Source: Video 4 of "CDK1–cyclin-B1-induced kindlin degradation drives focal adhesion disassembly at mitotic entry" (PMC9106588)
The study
The authors ask how adherent cells change their attachment to the substrate when they enter mitosis. They focus on kindlin-2 (K2, KIND2), a protein of focal adhesions that helps activate integrins, and compare cells carrying normal or mutated versions of it.

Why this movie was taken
It shows one mutant in a set filmed the same way. The cells are mouse fibroblasts whose own kindlin-1 and kindlin-2 genes were deleted and which express EGFP-tagged K2-5SA, in which serine 181 and four nearby serines are changed to alanine so they cannot be phosphorylated. Cells on fibronectin were held at the G2/M border with the CDK1 inhibitor RO3306 (20 h), which was then washed out; filming began immediately. Imaging is phase contrast, so no fluorescent marker is shown. Left: wide field with a white box; right: the boxed area enlarged. One frame every 5 min, printed clock 0 to 195 min. Scale bars 50 µm (left), 30 µm (right).

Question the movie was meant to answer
What do K2-5SA cells do, in shape and division, after release from RO3306?

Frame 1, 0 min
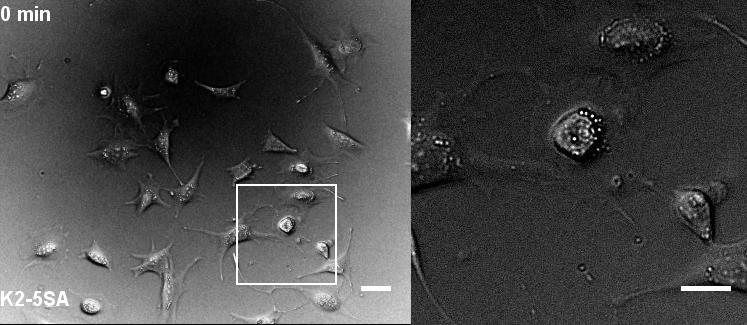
These fibroblasts hold onto fibronectin through integrins, which kindlin-2 and talin activate by binding their cytoplasmic tails, allowing focal adhesions to link the matrix to actin. When an adherent cell normally enters mitosis, CDK1-cyclin B rises, most focal adhesions come apart, and the cortex contracts and stiffens. The cell rounds up to make room for its spindle, staying tethered by retraction fibres and some residual integrin contacts, then divides and respreads. Here the only kindlin is K2-5SA, so the movie asks whether cells can make these changes when serine 181 and its four neighbours cannot be phosphorylated. Phase contrast shows shape and thickness, not the adhesions themselves.

RO3306 has just been washed out, so CDK1 should only now be regaining activity. Most cells are still spread and flat, with angular bodies and long, thin processes, which shows that the mutant kindlin supports attachment and spreading. A few are compact and bright, so thicker: in the enlarged area, one cell is nearly round and another is teardrop-shaped beside a spread neighbour. They may be poorly spread, unhealthy, or already entering mitosis; without visible chromosomes or a spindle, their shape alone cannot decide. No division is visible yet.

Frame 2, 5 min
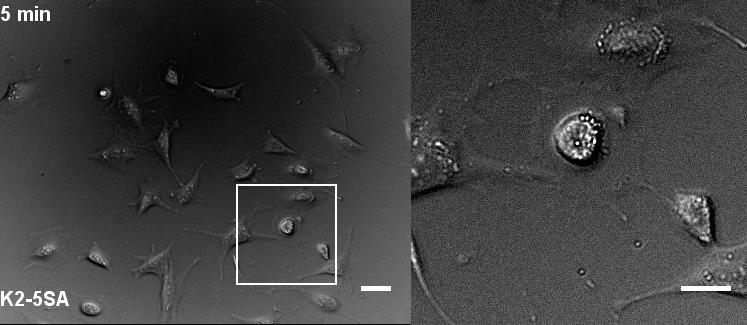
The population has not visibly begun mitotic rounding: most K2-5SA fibroblasts keep their spread bodies and long processes, so their attachments are still holding. Normal-kindlin cells filmed the same way can round this early, since several are already round at 0 min and one goes from spread to round by 5 min. Early rounding is therefore possible after RO3306 washout, but a single 5 min step is too short to call the mutant delayed.

The cells that were already compact show small edge changes. The nearly round cell in the enlarged area has a slightly smoother, more circular outline, with a small thin flap now clearer beside it. The teardrop-shaped cell has lost most of the thin lobe at its broad end, leaving a more angular body. Lobe withdrawal probably reflects local actomyosin contraction or ordinary protrusion turnover, and could occur without mitotic entry. The wide field dims while the enlarged view brightens, so these display changes do not mean the cells flattened or thickened. No furrow or daughter pair is visible.

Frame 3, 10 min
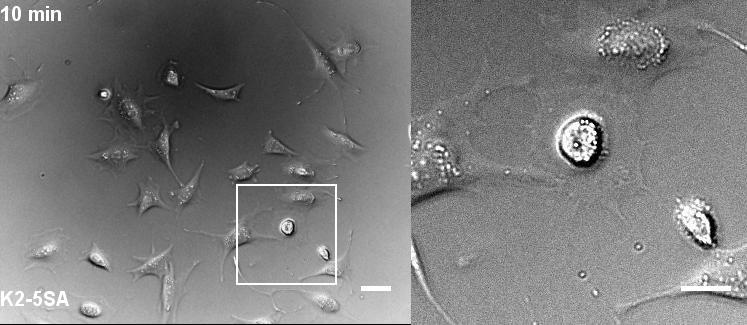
Two already compact cells in the enlarged area have contracted further, while most K2-5SA fibroblasts still hold their spread shapes and long processes. The nearly round cell has lost the small flap beside it and now has a smooth, circular outline. The angular cell near it has drawn into a shorter, narrower body with a granular end and one pointed end. Their strong halos suggest thicker bodies, though the sharper contrast across the field exaggerates this.

Cortical actomyosin is probably pulling in their edges as weak adhesions give way. That fits early mitotic rounding as CDK1 recovers, but poor adhesion or cell stress could look the same, and neither cell shows a furrow. Faint, scalloped margins of a very thin sheet are also clearer around the round cell. They may be its own attached periphery or an underlying neighbour, so the round outline does not prove that it has detached.

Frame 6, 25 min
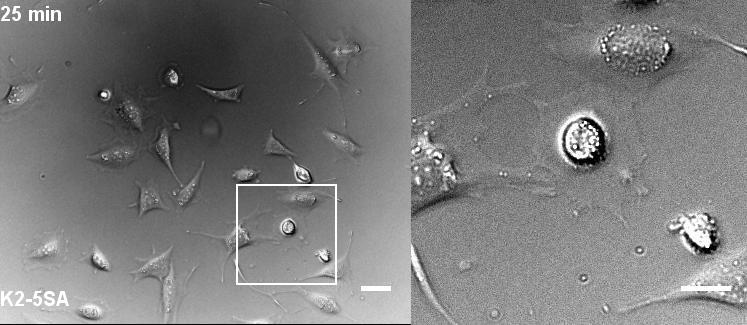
One more K2-5SA fibroblast is now withdrawing from its spread shape. The cell just above the enlarged area had an oval body with thin lobes; the lobes widen at 15 min, draw into pointed arms by 20 min, and by 25 min the cell is a thick, bright, lens-shaped body, with a narrow strand still running toward the triangular cell beside it. Speed and timing fit mitotic rounding as CDK1 recovers, with cortical tension pulling the body in faster than its remaining attachments release. The pointed shape suggests that some anchorage persists, but one cell cannot show that the mutation causes this.

The already round cell stays round without a furrow. Nearby, the thin sheet's margin breaks into small ruffled patches, probably local retraction or remnants, though whose membrane it is remains unclear. The angular cell pushes out short knobs that shift from one end to the other and retract. This looks like blebbing, where pressure lifts membrane off a contractile cortex, so stress or early death is now a serious alternative to mitotic entry. Most other cells remain spread.

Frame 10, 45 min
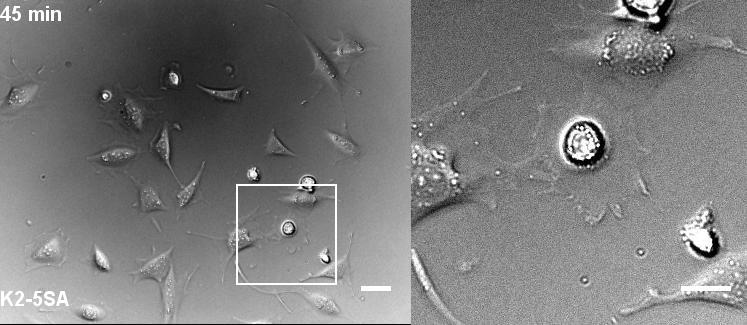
Two K2-5SA fibroblasts have now rounded, so some cells can withdraw from the substrate despite the mutation. The lens-shaped cell lost its strand to the triangular neighbour and became nearly spherical within 5 minutes, then stayed compact. It still has pointed extensions at its base, probably attachments resisting cortical tension. To its left, an oval cell contracted equally fast, looked irregular for about 10 minutes, then became a small, rounder body. CDK1-driven rounding fits the timing, but that uneven phase could also be blebbing from stress. A third cell, isolated and far from the enlarged area, smooths from an angular to an oval body by about 30 min, while a thin margin with small bright corners stays around it. Its centre has probably contracted while its edge remains attached.

The first round cell remains unfurrowed 35 minutes after becoming circular. Around it, small ruffles appear, shift and fade along the thin margin, so at least part of this is active, attached membrane, which makes inert remnants less likely. If it belongs to the round cell, that cell has contracted its body without releasing its periphery; ownership remains uncertain. The angular cell keeps reshaping its granular lobes without dividing. Most other cells stay spread.

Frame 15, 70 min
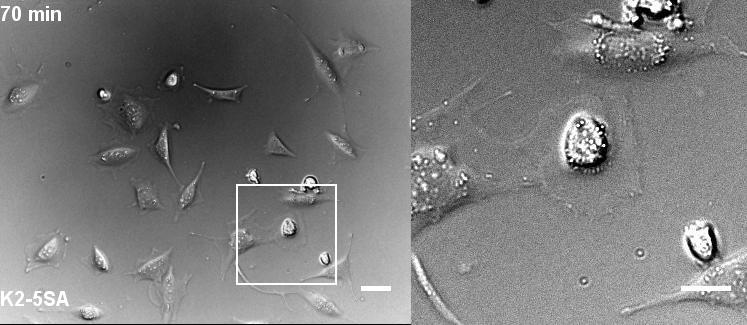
The first round K2-5SA cell is starting to relax its rounding without having divided. Over 25 minutes its circular body becomes egg-shaped and then broader and less even, its dark rim thins in places, and granules gather along its base. The ruffled patches around it give way to a smoother, more continuous margin enclosing the body. This makes it more likely that the sheet is the cell's own attached periphery, so it probably rounded only its central body while integrin adhesions held the edge. Falling cortical tension would let the body sink back into that sheet. Early anaphase elongation could also produce an oval, but no furrow is visible.

The lens-shaped cell pushes a flat process from its base by 60 minutes, then several lobes, which could be renewed spreading or blebbing. The angular cell keeps changing shape, ending as a smoother oval. Most other cells stay spread, although RO3306-released cells commonly enter mitosis within an hour; poor rounding and delayed entry both remain possible.

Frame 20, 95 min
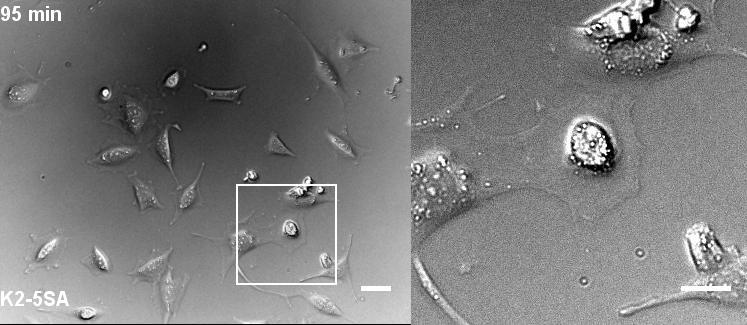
The K2-5SA cells that rounded are still not producing two clear daughters. The lens-shaped cell loses its sphere between 70 and 75 min: a smaller round body, about two-thirds of the former diameter, now tops an irregular mass, with a knob set off on a side process. By 80 min the round body is itself jagged and narrow. This comes about 45 min after the cell became spherical; two normal-kindlin cells filmed the same way took about 25 and 40 min from rounding to furrow. Mitotic exit with a distorted attempt at cleavage therefore fits, but blebbing without cytokinesis or death could look similar, and no chromosomes are visible.

The first round cell has not continued the relaxation I described at 70 minutes. Its base broadens briefly, then the body ends as a compact, thick oval, so cortical tension probably persists. Small ruffles appear along the surrounding margin at 80–85 minutes before it smooths again, consistent with a still-attached, active periphery.

The isolated cell becomes a pointed oval without dividing. The angular cell becomes columnar, then loses much of its dark rim beside its spread neighbour, suggesting flattening. Most other cells remain spread, making delayed or failed rounding more plausible, though many may not be in mitosis.

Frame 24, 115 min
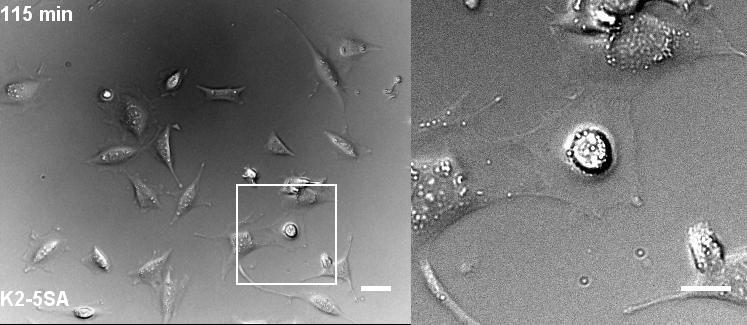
The first round K2-5SA cell tightens its cortex again instead of dividing. Its oval body becomes briefly more pointed at 100 min, then almost circular by 115 min, while its thin surrounding margin stays in place and a small ruffle forms there from 105 min. Renewed rounding inside an apparently attached periphery fits contractile tension working against adhesions that have not let go. It could be a prolonged mitotic arrest, although stress remains possible without a view of chromosomes.

The lens-shaped cell probably loses tension: its jagged mass lowers, its side knob flattens into the end of a process by 115 min, and other pointed processes extend from it. That favours respreading after a failed or distorted division over simple death. The flat granular body beside it has been a separate cell since 0 min, so it is a neighbour rather than a daughter.

The angular cell regains a thick rim by 100 min and keeps changing shape, so the flattening I suggested at 95 min was not lasting. Most other cells remain spread.

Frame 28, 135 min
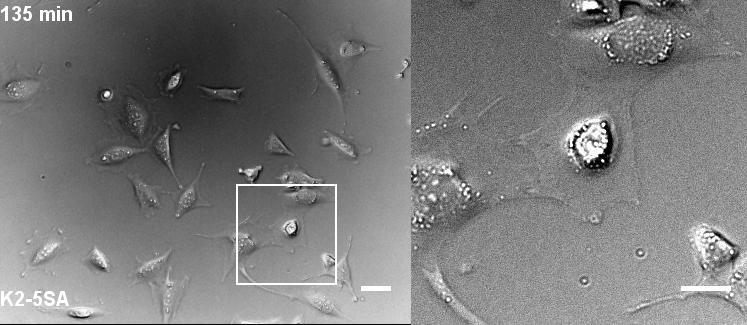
The K2-5SA cells that rounded are mostly giving up that shape without a clear division. The lens-shaped cell continues to respread: its thick, bright mass becomes low and grey by 135 min, favouring recovery of adhesion over death. It spreads beside its granular neighbour with a small bright knob left at its base, and no second daughter can be told apart. The small rounded cell to their left becomes a pointed triangle, consistent with attachment at its corners. The isolated cell, a compact oval earlier, is now a narrow spindle inside its thin margin, also undivided.

The first round cell stays circular to 120 min, then grows angular, its granules crowding toward the base, with no furrow. This suggests uneven cortical tension or the start of mitotic exit. Its surrounding margin now runs straight or inwardly curved between corners, the shape expected of membrane under tension between anchored points, supporting adhesions that persist through rounding.

The angular cell broadens from a column to a triangle by 125 min and largely keeps it, so its blebbing has probably given way to partial spreading. Most other cells remain spread.

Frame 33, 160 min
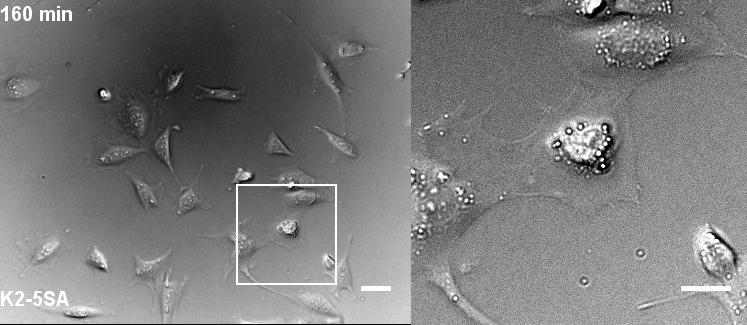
The first round K2-5SA cell is now losing its rounding, again without a visible furrow. Its body changes little until 145 min, then broadens, and by 160 min much of its thick dark rim has broken up and its granules have separated into distinct droplets around the centre. That layout is starting to resemble the ring of granules in its spread neighbours. Cortical tension is probably falling, letting the body settle into a periphery whose curved margin and corners have stayed in place. Exit from mitosis without cytokinesis would fit, but a similar relaxation at 70 min reversed, and without chromosomes neither mitosis nor its exit is proven.

The small cell left of the lens-shaped one draws in its corners by 145 min and then becomes irregular, so the attachment I inferred at 135 min did not last. The lens-shaped cell stays mostly low, with a small bright knob at its base. The angular cell narrows from a triangle to a pointed oval, undoing its partial spreading. Most other cells remain spread.

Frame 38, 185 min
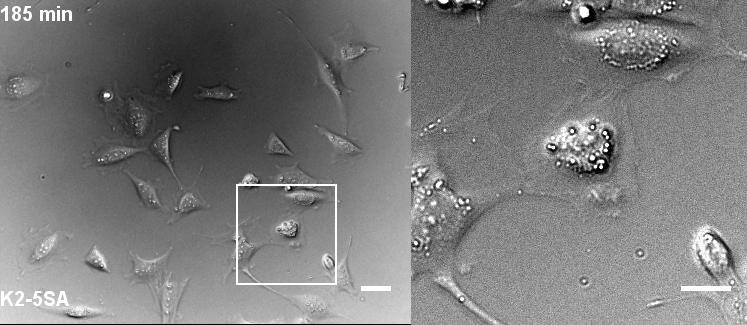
The first round K2-5SA cell stalls partway through relaxing, neither respreading fully nor dividing. Its body takes a blunt triangular shape by 165 min and largely keeps it, with droplets ringing the upper edge but still crowded against a dark, thick base. This suggests intermediate cortical tension and no clear cytokinesis. The surrounding periphery stays active: ruffles appear first beside the body, then at the sheet's outer corner by 185 min, so that edge is not simply fixed in place. The curved lower margin runs continuously into the spread neighbour to the left, so I assigned the sheet to the round cell too firmly; part may be the neighbour's, weakening it as evidence for persistent adhesions.

The small cell left of the lens-shaped one rounds briefly at 170 min, then lowers, again without daughters. The angular cell remains a compact oval. Most others stay spread 185 minutes after washout, consistent with impaired mitotic rounding or entry, but their cell-cycle stage remains unseen.

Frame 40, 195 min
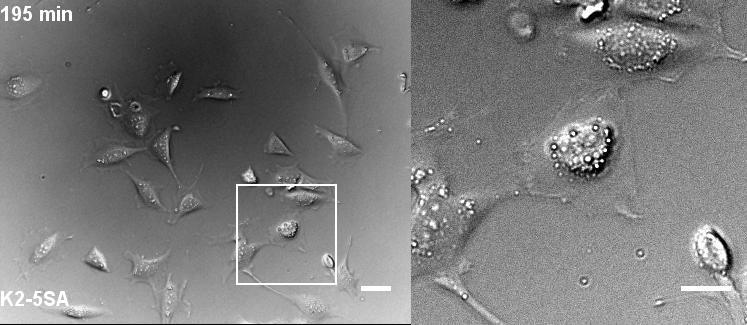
The first round K2-5SA cell relaxes slightly further but ends the movie undivided. Its blunt triangle becomes a broad oval by 195 min, and its droplets spread along both sides, nearer the ring seen in spread neighbours. The thick, dark base persists, so cortical tension has probably fallen only in part. The ruffle at the sheet's outer corner shrinks to a thin streak, while the curved margin holds, as expected where a ruffle folds back and nearby anchorage remains.

The lens-shaped cell's bright knob elongates irregularly between 190 and 195 min, more like a bleb or cell fragment than a daughter. The angular cell stays oval, and the isolated cell remains a single narrow spindle.

Over 195 minutes, most cells stayed spread and the few that rounded produced no clear daughters. In the matched normal-kindlin movie, by contrast, at least eight cells round up and form daughter pairs within 60 min. The comparison supports K2-5SA impairing adhesion release and division, but one field of each kind, with no mitotic marker, cannot show at which step the mutant cells fail.

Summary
Fibroblasts hold fibronectin through integrins activated by kindlin and talin. Normally, CDK1 activity at mitotic entry loosens these adhesions and stiffens the cortex, so the cell rounds, divides and respreads. With K2-5SA as the only kindlin, most of the roughly 27 cells in view kept spread bodies and processes from 0 to 195 min, so the mutant supports lasting adhesion.

A few cells contracted. The enlarged cell, already compact at 0 min, was circular by 10 min, relaxed partly at 70 min, rounded again by 115 min and ended as a broad, undivided oval. The lens-shaped cell gathered by 25 min, was nearly spherical from 30 to 70 min, broke into an irregular, lobed shape by 75–80 min and flattened by 135 min. An isolated cell became a compact oval by 30 min, then a narrow spindle. The angular cell blebbed and changed shape repeatedly. These changes probably reflect cortical tension competing with adhesion, but stress could contribute.

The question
The movie answers this partly. After release, most K2-5SA cells stay spread, and the few that round or contract produce no clear daughters. The enlarged cell shows this best: its body is circular at 25 min, compact inside a thin margin at 95 and 135 min, and broader but undivided at 195 min. The lens-shaped cell may have attempted a distorted division at 75 min.

The matched normal-kindlin movie looks different: many cells become smooth spheres, and at least eight form daughter pairs within 60 min. In another line, RPE-1, most cells also finish mitosis about an hour after RO3306 release [PMC12112338]. This supports K2-5SA hindering adhesion release, rounding and division, as keeping integrins hyperactive with manganese does in HeLa cells [PMC6122981]. The block is not absolute: in another K2-5SA movie of this study, one cell rounds fully and splits into two daughters by about 55 min. No chromosomes or adhesions are visible, and many cells here may not have entered mitosis.

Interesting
The enlarged cell's body seems to round within a sheet that keeps its margin and corners (95–135 min). Its cortex may contract while peripheral adhesions persist. Part of that sheet may belong to a neighbour, but the isolated cell also rounds inside a thin margin with no neighbour touching it, and a cell in the other K2-5SA movie does the same before it dies. I am fairly sure of the pattern, less of its cause. A membrane label with paxillin and active-integrin imaging would test this.

The enlarged cell relaxes, tightens and relaxes again (70, 115, 160–195 min). Unstable cortical tension, mitotic delay or stress could cause this. I am confident of the shape changes but not of the cause. Labelled chromosomes, a CDK1 activity reporter and myosin imaging would separate these options.

The lens-shaped cell stays spherical for about 40 min, becomes two-part and lobed, then respreads with no second daughter that can be told apart. It may have failed cytokinesis and become binucleate, divided in a way hidden by overlap, or only blebbed. I am unsure which. A DNA label and a membrane marker would decide.

